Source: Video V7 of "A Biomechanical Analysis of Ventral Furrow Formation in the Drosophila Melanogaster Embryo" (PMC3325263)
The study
The authors film living Drosophila embryos in cross-section, track the tissue in wild type and several mutants, and compare the measured shapes with a computer model in which active cell forces can be switched on or off, to ask what each force contributes to ventral furrow formation.

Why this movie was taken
It is the live recording of an embryo doubly mutant for concertina and t48, a genotype chosen to test the role of apical constriction. The embryo carries Sqh-GFP, which labels myosin II (shown in grey). Single panel: a transverse two-photon section about 110 µm from the posterior end, dorsal side up, ventral side down. Before cells move, apical surfaces face outwards and basal ends face the central yolk; a vitelline membrane surrounds the embryo. A label on the first frame reads "cellularisation". Images were acquired every 45 s; no clock is printed, and whether each movie frame is one acquisition is not stated. Scale bar 20 µm.

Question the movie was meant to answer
How do the myosin signal and the shape of the epithelium, especially on the ventral side, change over time in this mutant?

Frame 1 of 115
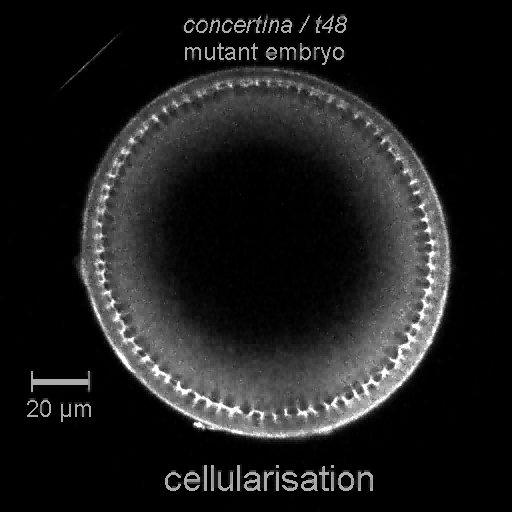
The embryo is still dividing its shared cytoplasm into cells: membrane furrows grow inward between the cortical nuclei, with myosin II concentrated at their leading tips. In this section, Sqh-GFP forms a nearly continuous necklace of bright, often Y-shaped foci around the whole circumference. The front is shallow, about 6–8 µm beneath the surface and deepest ventrally, so cellularisation is at an early stage. The dark pockets just inside the foci are probably nuclei, which exclude the myosin reporter. Deeper lies the yolk-rich interior, where little signal is detected.

In wild type, once cells form, ventral mesoderm cells lose basal myosin and accumulate it apically. Their apices constrict, the cells lengthen and then shorten, and the sheet folds inward. Concertina, a Gα12/13 protein acting downstream of the Fog signal, and T48, a transmembrane protein that recruits RhoGEF2, work in parallel to activate apical Rho and myosin; embryos lacking both resemble twist mutants (PMC7054018). Removing both tests what the epithelium can still do when apical constriction is severely impaired.

For now the ventral epithelium is smoothly curved, with no furrow or flattening. The bright outer rim is present well beyond the ventral side and coincides with the surface and vitelline membrane, so it is not evidence of apical mesodermal myosin.

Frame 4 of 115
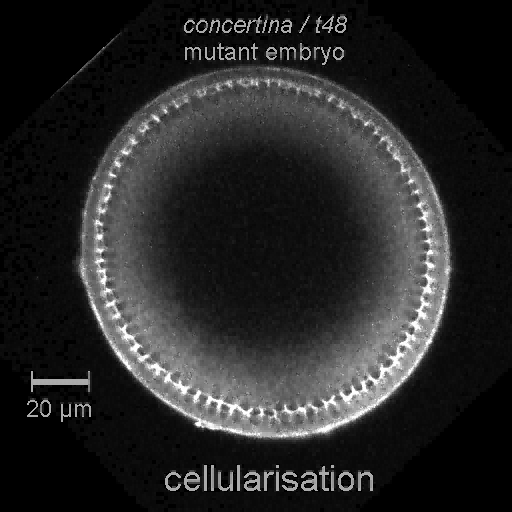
The membrane furrows are still in early cellularisation, and they advance only slowly over this interval. Myosin II stays concentrated at their tips, and the front deepens by just under 1 µm ventrally, by similar or smaller amounts on the flanks and barely at all dorsally. If each frame is one acquisition, only a little over two minutes have passed, so even the ventral furrows move at roughly 0.4 µm/min. That fits the slow first phase of furrow ingression known from other embryos, when membrane is added gradually before the faster later phase.

The individual Y-shaped foci change slightly in outline, probably as actomyosin at the furrow bases rearranges or as the plane samples it differently. The necklace nevertheless remains continuous around the embryo, with no selective ventral loss of basal myosin and no new ventral apical accumulation. The ventral surface stays rounded, so nothing here yet tests the missing *concertina* and *t48* functions.

My earlier reading of the dark pockets as nuclei is tentative, since Sqh-GFP alone cannot distinguish them from other reporter-poor spaces near the furrow tips.

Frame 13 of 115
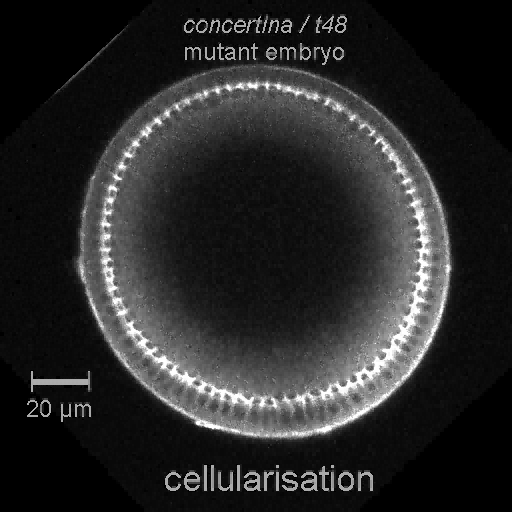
The furrows are now advancing, lengthening the forming cells all around the embryo. The myosin II front has moved from about 8–9 to about 12 µm below the ventral surface, by roughly 2–2.5 µm along the flanks and by little more than 1 µm dorsally, so the ventral lead widens. At one acquisition per frame this is between about 0.2 and 0.6 µm/min, still compatible with slow-phase ingression. The advance is gradual, without a clear sudden acceleration.

Sqh-GFP at the tips has become brighter and the foci more connected, especially dorsally and ventrolaterally. More myosin is probably joining the basal actomyosin network as neighbouring furrows link.

Ventrally, reporter-poor columns now stand out between the surface and the front. These fit elongating nuclei better than the pockets I called nuclei earlier, since those pockets travel inward with the front; they could still be basal nuclear ends.

Basal myosin remains ventrally and the surface stays rounded, so mesoderm shape change has not begun.

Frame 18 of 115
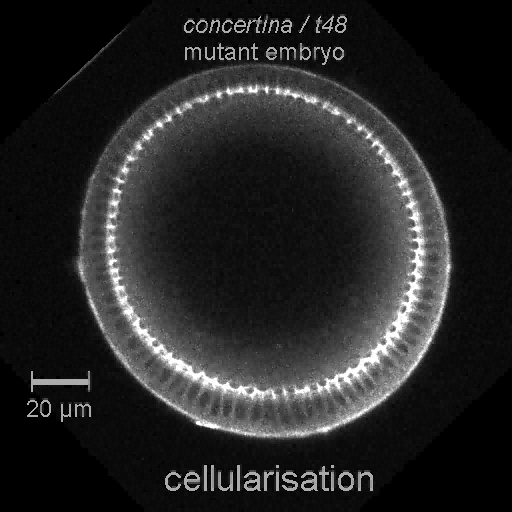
The furrows keep elongating the forming cells, and ventrally they now seem to be speeding up. The myosin II front has gone from about 12 to 14–15 µm below the ventral surface, but only about 1–2 µm deeper along the flanks and roughly 1 µm dorsally. At one acquisition per frame, the ventral rate is about 0.7–0.8 µm/min, against roughly 0.5 before, so these furrows may be entering the faster phase of ingression known from other embryos. Faster ventral ingression is also known from wild type, so it need not reflect the mutations.

The reporter-poor columns lengthen ventrally and now appear farther up the flanks, as expected of elongating nuclei. The small round pockets remain among the myosin foci as the front advances, apart from these columns. I now think they are more likely openings framed by actomyosin at the still-open cell bases than basal nuclear ends.

Basal myosin stays strong ventrally, without distinct apical accumulation or flattening, so cellularisation alone explains the changes.

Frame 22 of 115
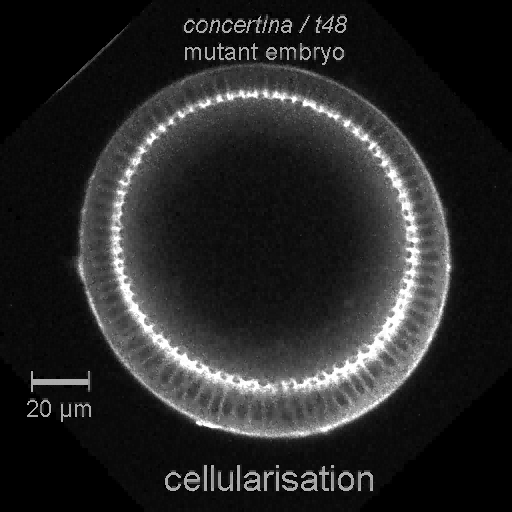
Ingression is now speeding up around the whole embryo, so the forming cells lengthen faster on every side. The myosin II front deepens by about 1.5–2.5 µm on the flanks, to about 13 µm, and by rather more than 1.5 µm dorsally, to about 11 µm. Ventrally it gains about 2.5 µm, reaching about 17 µm. At one acquisition per frame, the furrows now move at about 0.8 µm/min ventrally, 0.6–0.7 on the flanks and 0.55 dorsally. The ventral cells therefore keep their lead over the flanks and continue to pull ahead of the dorsal cells, so ingression is both earlier and faster ventrally.

The reporter-poor columns sharpen on the flanks and faintly dorsally. Ventrally, a hazy band increasingly separates them from the front, as if the furrow tips are passing the nuclear bases. In other embryos, fast ingression begins around that point.

Basal foci are thinner near the ventral midline than ventrolaterally, but they already were at the start of this interval, so this is not yet evidence of mesodermal myosin loss. No distinct apical accumulation or flattening has appeared.

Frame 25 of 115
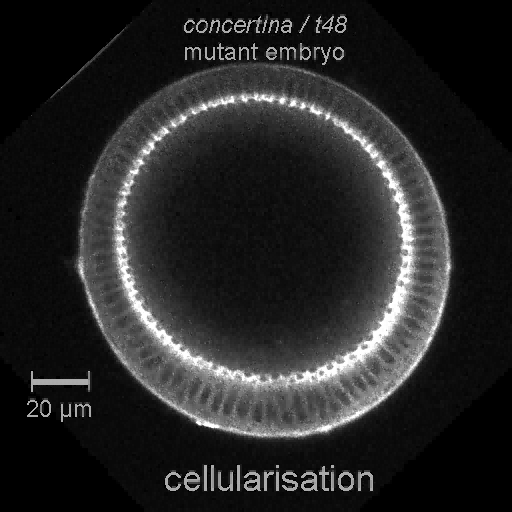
The ventral furrows have now reached fast ingression, so the future mesoderm side still lengthens at least as quickly as any other part of the embryo. Ventrally, the myosin II front gains nearly 2.5 µm to lie just under 20 µm deep, against about 1.5–2.5 µm on the flanks and 1.5 µm dorsally. At one acquisition per frame, that is close to 1 µm/min ventrally, 0.7–1 on the flanks and 0.6 dorsally. The speed has risen steadily since the start, without a separate ventral surge, and the gap between ventral and dorsal cells keeps growing.

The reporter-poor columns stay near the surface while the hazy band beneath them broadens, which supports furrow tips having passed the probable nuclei. The extra depth is probably cytoplasm enclosed by newly added lateral membrane.

Small openings persist among the foci, so the cell bases are probably still open to the yolk. Midline foci remain thin but continuous. With no new apical accumulation or flattening, this elongation still belongs to cellularisation, not furrowing.

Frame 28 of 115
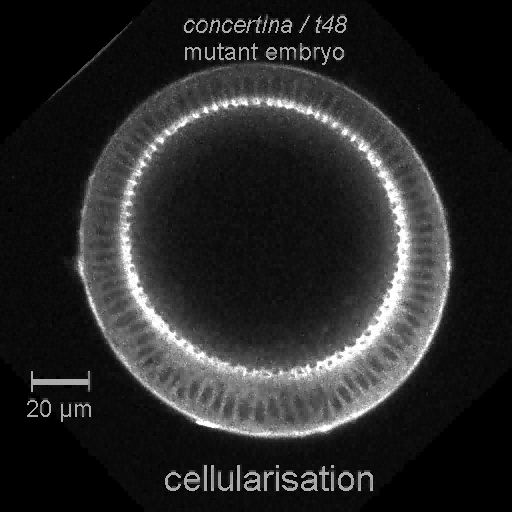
The furrows keep lengthening the forming cells, still fastest on the ventral side. The myosin II front advances by about 2 µm ventrally, slightly less on the flanks and just over 1 µm dorsally, reaching about 22 µm ventrally, 16–17 µm on the flanks and 13–14 µm dorsally. At one acquisition per frame this is about 1 µm/min ventrally, 0.8 on the flanks and 0.55 dorsally. The ventral cells are now about 8 µm taller than the dorsal ones.

Dorsally and on the flanks, the reporter-poor columns, probably nuclei, become clearer as the front moves inward. Ventrally, the hazy cytoplasmic band beneath them broadens again.

Sqh-GFP foci at the ventral midline become finer and weaker: over this interval their contrast against the cytoplasm falls by about a fifth, while that on the flanks hardly changes. This could be the first sign of basal myosin loss in the mesoderm, although the midline foci were already thinner before and remain nearly continuous. Small openings among them suggest that cell bases are still open. With no distinct apical accumulation or flattening, furrow formation has not visibly begun.

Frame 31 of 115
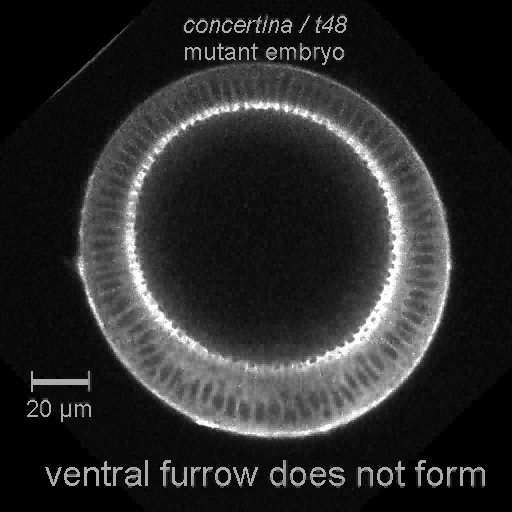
The ventral cells now appear to be losing basal myosin II, while their neighbours keep it. Sqh-GFP foci at the ventral midline have faded over this interval into a thin, broken line, but the band stays thick and bright ventrolaterally, on the flanks and dorsally. This strengthens what I called only a possible first sign. In wild type, mesoderm cells lose basal myosin as furrowing begins; if this is the same event, it can start without Concertina and T48. Dilution as the bases reorganise could also contribute.

The furrows meanwhile keep advancing, by about 2 µm ventrally (to about 24 µm), slightly more on the flanks and about 1 µm dorsally. Openings persist among the lateral foci, so cellularisation is probably still finishing there, although the authors' label now reads "ventral furrow does not form".

No distinct apical myosin gain accompanies the basal loss, and the ventral surface stays rounded. That fits impaired apical activation, but it is too early to show that furrowing fails.

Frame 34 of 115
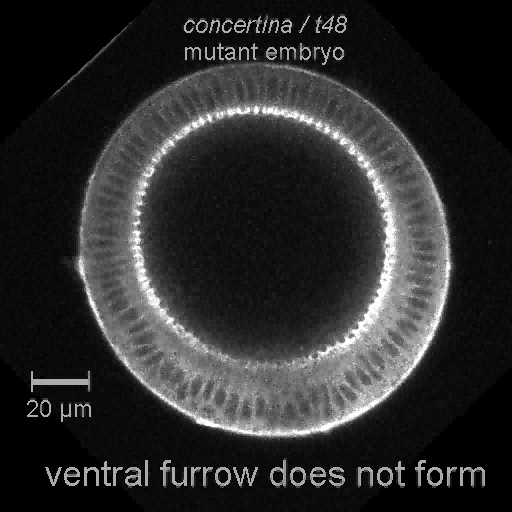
The ventral cells continue to lose basal myosin II. Sqh-GFP at the ventral midline has dimmed from a thin, broken line of foci to scarcely more than the cytoplasmic haze, and the weak stretch now reaches somewhat farther into the ventrolateral epithelium, mostly on one side. Because the flanks and dorsal side keep bright foci, overall bleaching cannot explain the pattern. This supports regional, probably mesodermal, release of basal myosin despite the two mutations.

Elsewhere the furrows still deepen, by about 1.5 µm dorsally and 1.5–2 µm on the flanks, against little more than 1 µm ventrally (to about 25 µm), so the other cells have begun to catch up. Their basal band is thinner, with more compact foci and smaller openings, probably as actomyosin rings narrow the cell bases late in cellularisation.

No clear apical myosin gain or ventral flattening follows, so basal loss so far proceeds without visible apical constriction.

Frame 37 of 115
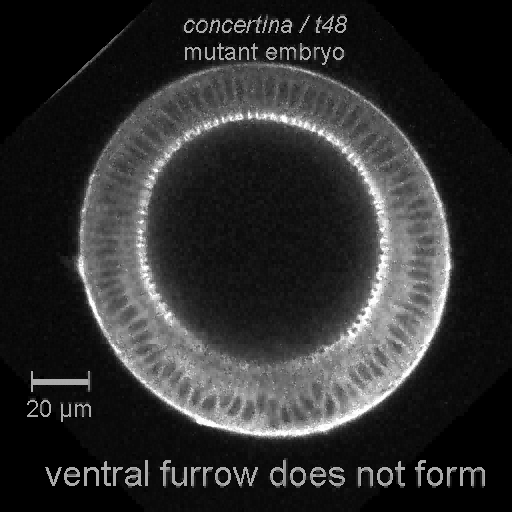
The zone of basal myosin loss is spreading from the ventral midline into the ventrolateral cells. The weak Sqh-GFP stretch now reaches up both sides to fairly distinct ends, beyond which compact foci persist. It spans nearly a quarter of the circumference, close to the usual width of the mesoderm, so this is probably a mesoderm-wide programme, not a midline defect. It also indicates that releasing basal myosin does not require Concertina and T48.

The ventral bases have stopped advancing and have begun to pull back, by about 1 µm from their deepest position of about 25–26 µm, while the dorsal front gains about 2 µm and the flanks about 1.5–2 µm. At one acquisition per frame, that is roughly 0.7–1 µm/min, so the rest of the embryo is in fast ingression and catching up. There the myosin band thins, probably as the basal rings narrow.

Ventral reporter-poor columns, probably nuclei, look less regularly aligned, perhaps as the bases relax. The surface stays rounded without distinct apical myosin gain, so basal release is not producing a furrow.

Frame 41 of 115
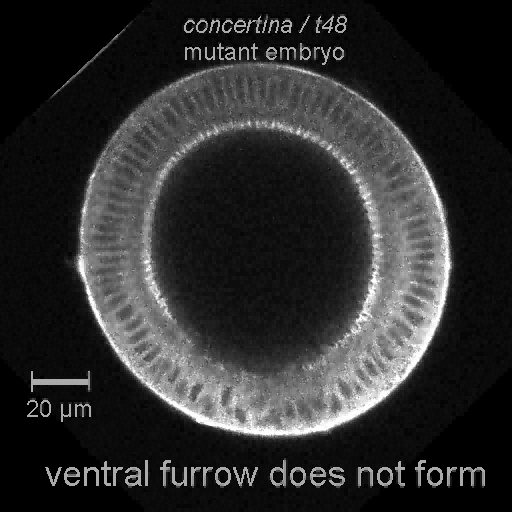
The ventral cells are now clearly shortening, while the rest of the epithelium still grows taller. At the ventral midline the basal boundary retreats by about 3.5–4.5 µm, to roughly 22 µm from the surface. At one acquisition per frame that exceeds 1 µm/min, as fast as the cells had lengthened. Over the same interval the myosin II front advances nearly 3 µm dorsally and about 1.5–2.5 µm on the flanks, so the yolk space becomes egg-shaped, with its narrower end pointing ventrally. Probably the advancing dorsal and lateral bases displace yolk against ventral bases softened by myosin loss. Active shortening of the mesoderm cells is an alternative.

Outside the ventral zone, the basal Sqh-GFP band becomes thinner and dimmer, as expected if basal rings near closure and release myosin. Ventral reporter-poor columns, probably nuclei, become patchier and lie at uneven depths, consistent with less orderly cell packing.

The ventral rim looks slightly brighter, but so do the flanks and dorsal side, and the ventral rim is close to display saturation and merges with the vitelline membrane. This gives no sign of a mesoderm-specific apical gain. The surface stays round, so the cells shorten without any visible furrow.

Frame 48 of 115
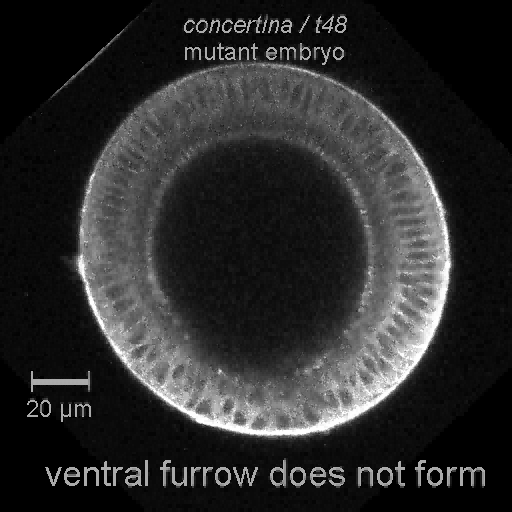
The cells outside the ventral zone are now probably finishing cellularisation, releasing basal myosin II in turn. Their Sqh-GFP foci fade progressively to a faint, intermittent line, most completely dorsally, while the cytoplasmic haze and outer rim persist, so bleaching alone is unlikely. The mesoderm therefore lost its basal band earlier, and regional timing, rather than release itself, set it apart. Dorsal cells gain about 3 µm, to roughly 25–26 µm, while the flanks gain only about 0.5–2 µm.

The ventral cells shorten by another 1.5–2 µm in the first few minutes, to about 20 µm, and then hold. They are now the shortest in the section, some 5–6 µm below their peak height. Their probable nuclei have become rounder and line up close beneath the surface. In wild type, constricting mesoderm cells drive nuclei basally; their apical position here fits the lack of effective constriction. The rounding probably reflects the shorter cells.

The ventral rim stays bright but still merges with the vitelline membrane, and the surface shows no flattening or furrow.

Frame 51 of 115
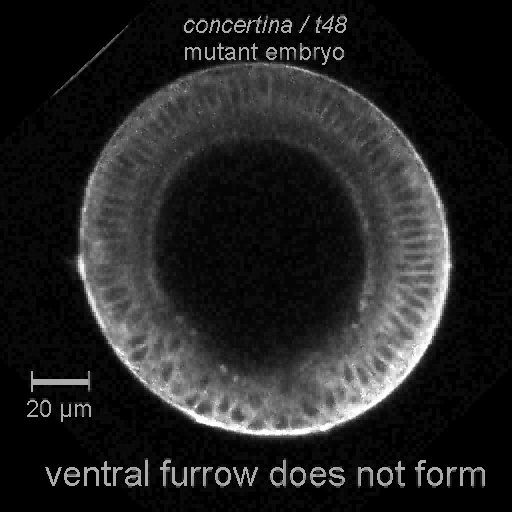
The lateral and dorsal cells are nearing the end of their release of basal myosin II, while the ventral epithelium becomes less orderly at its base. On the flanks, Sqh-GFP foci dwindle to a faint dotted line with a few brighter spots. The latest image makes this line look smooth, but it is blurred and dimmer overall, so the loss of dots there is not biological. The basal front gains at most about 1 µm, as expected if furrow ingression is ending.

Near the ventral midline, the basal boundary now has a shallow, dim notch between slightly fuller ventrolateral tissue. Probably some midline cells are shorter, with weakly held bases that yield to yolk as their neighbours bulge inward; cells leaning out of the plane could look similar. The notch opens toward the yolk, so it is not a ventral furrow. Probable nuclei stay close beneath a still-round surface, giving no sign of effective apical constriction.

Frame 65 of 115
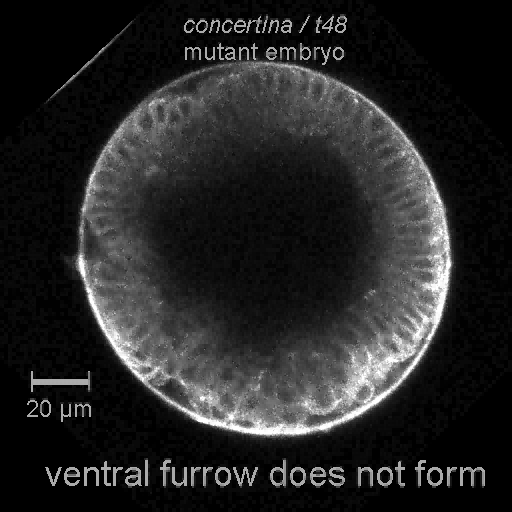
The embryo has moved past the stage when a ventral furrow should form, and its epithelium is now buckling in irregular places. The cell layer peels away from the vitelline membrane, first ventrolaterally on one side and soon after on the flank of that side, then ventrolaterally on the other side and dorsolaterally, leaving shallow, fluid-filled gaps. At one acquisition per frame, the first gap opens within about two minutes of the start of this interval and the last about six to seven minutes later. The ventral midline mostly stays close to the membrane and no central furrow deepens. Germ-band extension probably moves tissue through this section, with the uninternalised mesoderm still at the surface. Loss of Concertina resembles loss of Fog (PMC7054018), and in *fog* mutants the posterior midgut does not invaginate and the extending germ band buckles (PMC4636290), so such folding may be a second effect of this genotype; one section cannot show which.

These gaps finally separate the cell surface from the rim. Sqh-GFP outlines apical and lateral cell borders there, most strongly ventrolaterally, so cortical myosin does accumulate, but late and unevenly. It could be residual mesodermal contractility or ectodermal junctional myosin.

Scattered remnants of the basal myosin line persist dorsally and on the flanks for several minutes before the basal boundary blurs. The yolk space becomes lopsided, probably as cells tilt or move through the plane. Ventral nuclei, if that is what the reporter-poor spaces are, now lie at several depths, and the midline notch no longer stands out.

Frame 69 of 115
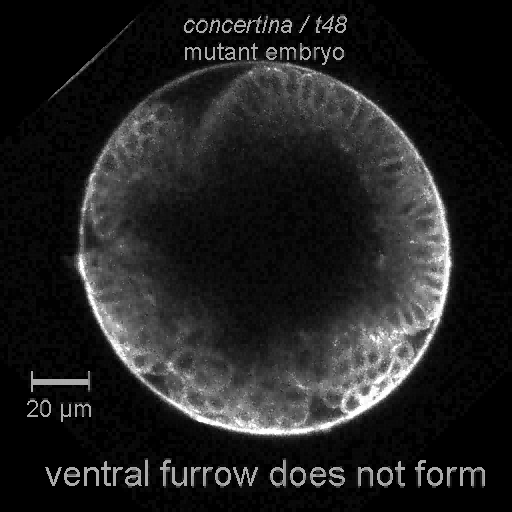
The epithelium is now folding deeply, but not where the mesoderm should invaginate. On one dorsolateral side, the shallow gap opens progressively into a cleft reaching roughly 20–25 µm inward, and the dorsal cells curve down along its wall. No strong myosin line marks this wall, so apical contraction there is not evident, although Sqh-GFP is dim dorsally anyway. The cleft may be a dorsal fold cut obliquely, or tissue buckling as germ-band movements compress it.

Ventrolaterally on the opposite side, rounded cell profiles outlined by myosin progressively fill the middle of the gap and press against the vitelline membrane, leaving pockets on either side. Seeing several such layers suggests that tilted tissue is moving through the plane, so cells are cut crosswise; cell rounding, perhaps for division, is an alternative.

The strong cortical myosin here is therefore not restricted to apical surfaces. The midline still lies against the membrane; the nearby pocket is off-centre and shallow, so it does not resemble a delayed ventral furrow.

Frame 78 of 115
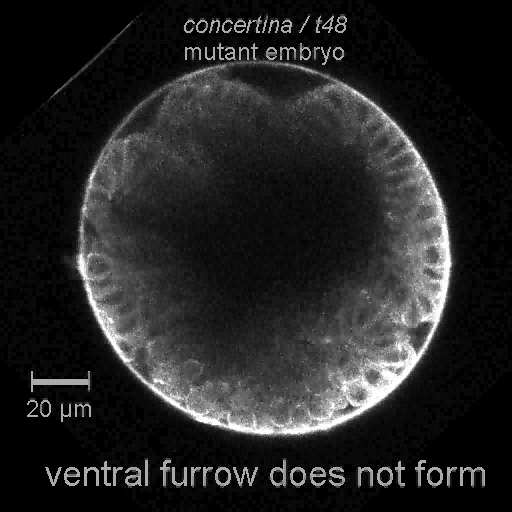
The uninternalised ventral cells are now losing their columnar order and rounding up at the embryo surface. Round profiles about 8–10 µm across, outlined by cortical Sqh-GFP, appear beside the ventral midline and come to line the vitelline membrane. In wild type, mesoderm cells divide after they have invaginated, so these may be mesoderm cells rounding for division in the wrong place, though no cleavage is visible. Loss of epithelial character is an alternative.

The myosin-rich ventrolateral cells change from several layers to one neat columnar row, then to fewer, larger, rounder profiles. Such quick replacement supports tissue moving through the section. The pocket nearest the midline closes, which weakens any reading of it as an incipient furrow.

Dorsally, the epithelium peels farther from the membrane, then bulges back between two indentations, one newly formed near the dorsal midline. The earlier deep cleft has opened out and become shallower, so it was transient. Dorsal buckling is the likelier cause, because in *fog* mutants, which *concertina* mutants resemble, the posterior pole does not move dorsally and the germ band buckles (PMC4636290); germ-band tissue arriving dorsally remains possible.

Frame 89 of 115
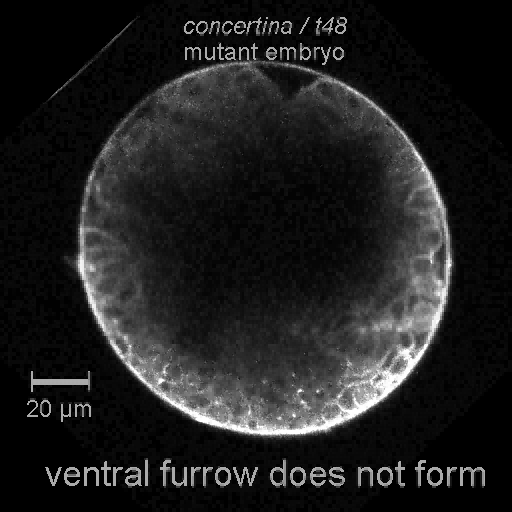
The uninternalised ventral cells may now be dividing at the embryo surface. Their round outlines give way to short Sqh-GFP bars between cells, then to compact dots lying a little deeper among less clearly bounded cells. Contractile rings closing to midbody remnants would produce that sequence, which is compatible with the mitotic reading of the rounding, although no single ring can be followed to closure. Breakdown of the epithelial junctions could also leave scattered foci.

At the border between the myosin-rich ventrolateral cells and the flank, the small gap closes, then a Sqh-GFP line extends 15–20 µm inward from that site, with elongated cells slanting beside it. The epithelium has probably folded here, pressing two cortices together; a fold entering the section from elsewhere is equally possible. Its off-centre position and lateness argue against a rescued ventral furrow.

Dorsally, tissue refills the dorsolateral gap and narrows the indentation near the midline from about 35–40 to 20–25 µm, so the dorsal folds are changing shape quickly or moving through the plane. The midline surface remains unfurrowed.

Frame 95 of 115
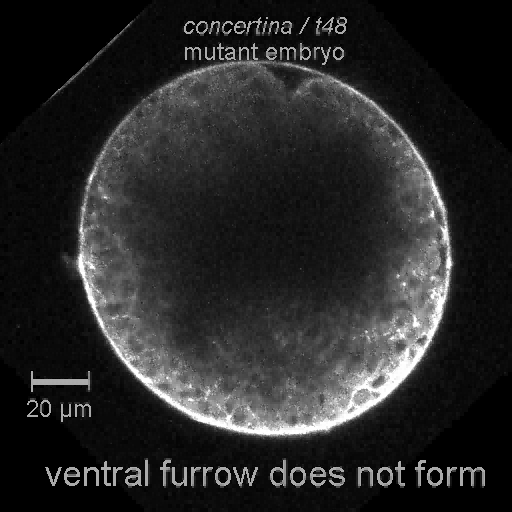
The ventral cells remain at the surface and continue to change shape asynchronously, without invaginating. New round profiles outlined by Sqh-GFP appear beside the midline as the earlier compact foci become sparse. Ventrolaterally, flattened, stacked cells give way to a few larger round ones against the vitelline membrane. Further mitotic rounding would fit, but no cleavage can be followed, and tissue moving through the section would also replace one profile with another.

The myosin line at the ventrolateral border breaks into scattered clumps instead of deepening or opening into a cleft. This weakens my fold reading: it was probably a transient contact between cell layers or a fold leaving the plane.

Faint, streaky tissue now reaches about 35–40 µm in from the ventral surface, perhaps because cells are piling up or tilted tissue is entering the section; a general rise in haze may exaggerate its depth. The dorsal indentation narrows slightly but persists, probably as germ-band movement continues. The ventral midline still has no furrow.

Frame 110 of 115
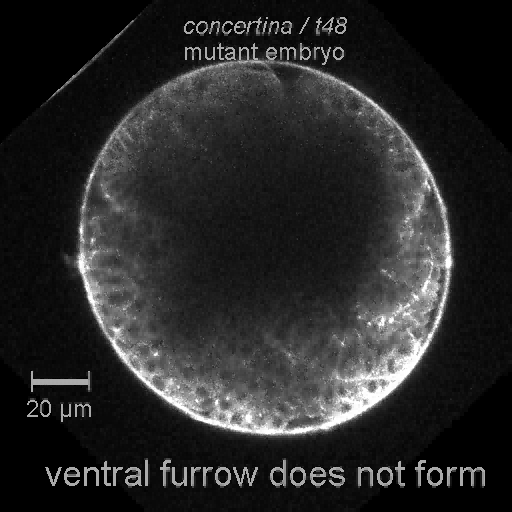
The epithelium is now folding and layering at its sides, while the ventral cells remain uninternalised. On the more myosin-rich side, Sqh-GFP lines repeatedly form between round cells, shift and reconnect. By the end, one runs about 25 µm inward from the ventrolateral surface, and a longer curved one sweeps in from the flank. This revises my last note: the first line broke up, but recurring longer ones make folds or contacts between cell layers more likely. Shorter oblique lines also appear higher on both flanks, so the deformation is partly bilateral, as expected if germ-band movements carry folded tissue through the section. Junctional myosin in tilted ectoderm is an alternative.

Beside the ventral midline, small dark profiles become more numerous and lie at several depths. Smaller daughter cells or nuclei after division would fit, as would oblique sectioning. A thin pocket opens against the membrane near the midline but stays shallow and does not draw the sheet inward. Dorsally, the indentation keeps closing, from nearly 20 to about 11 µm wide, so it is not deepening into an invagination. Late cortical myosin here therefore accompanies irregular folding, without restoring a central ventral furrow.

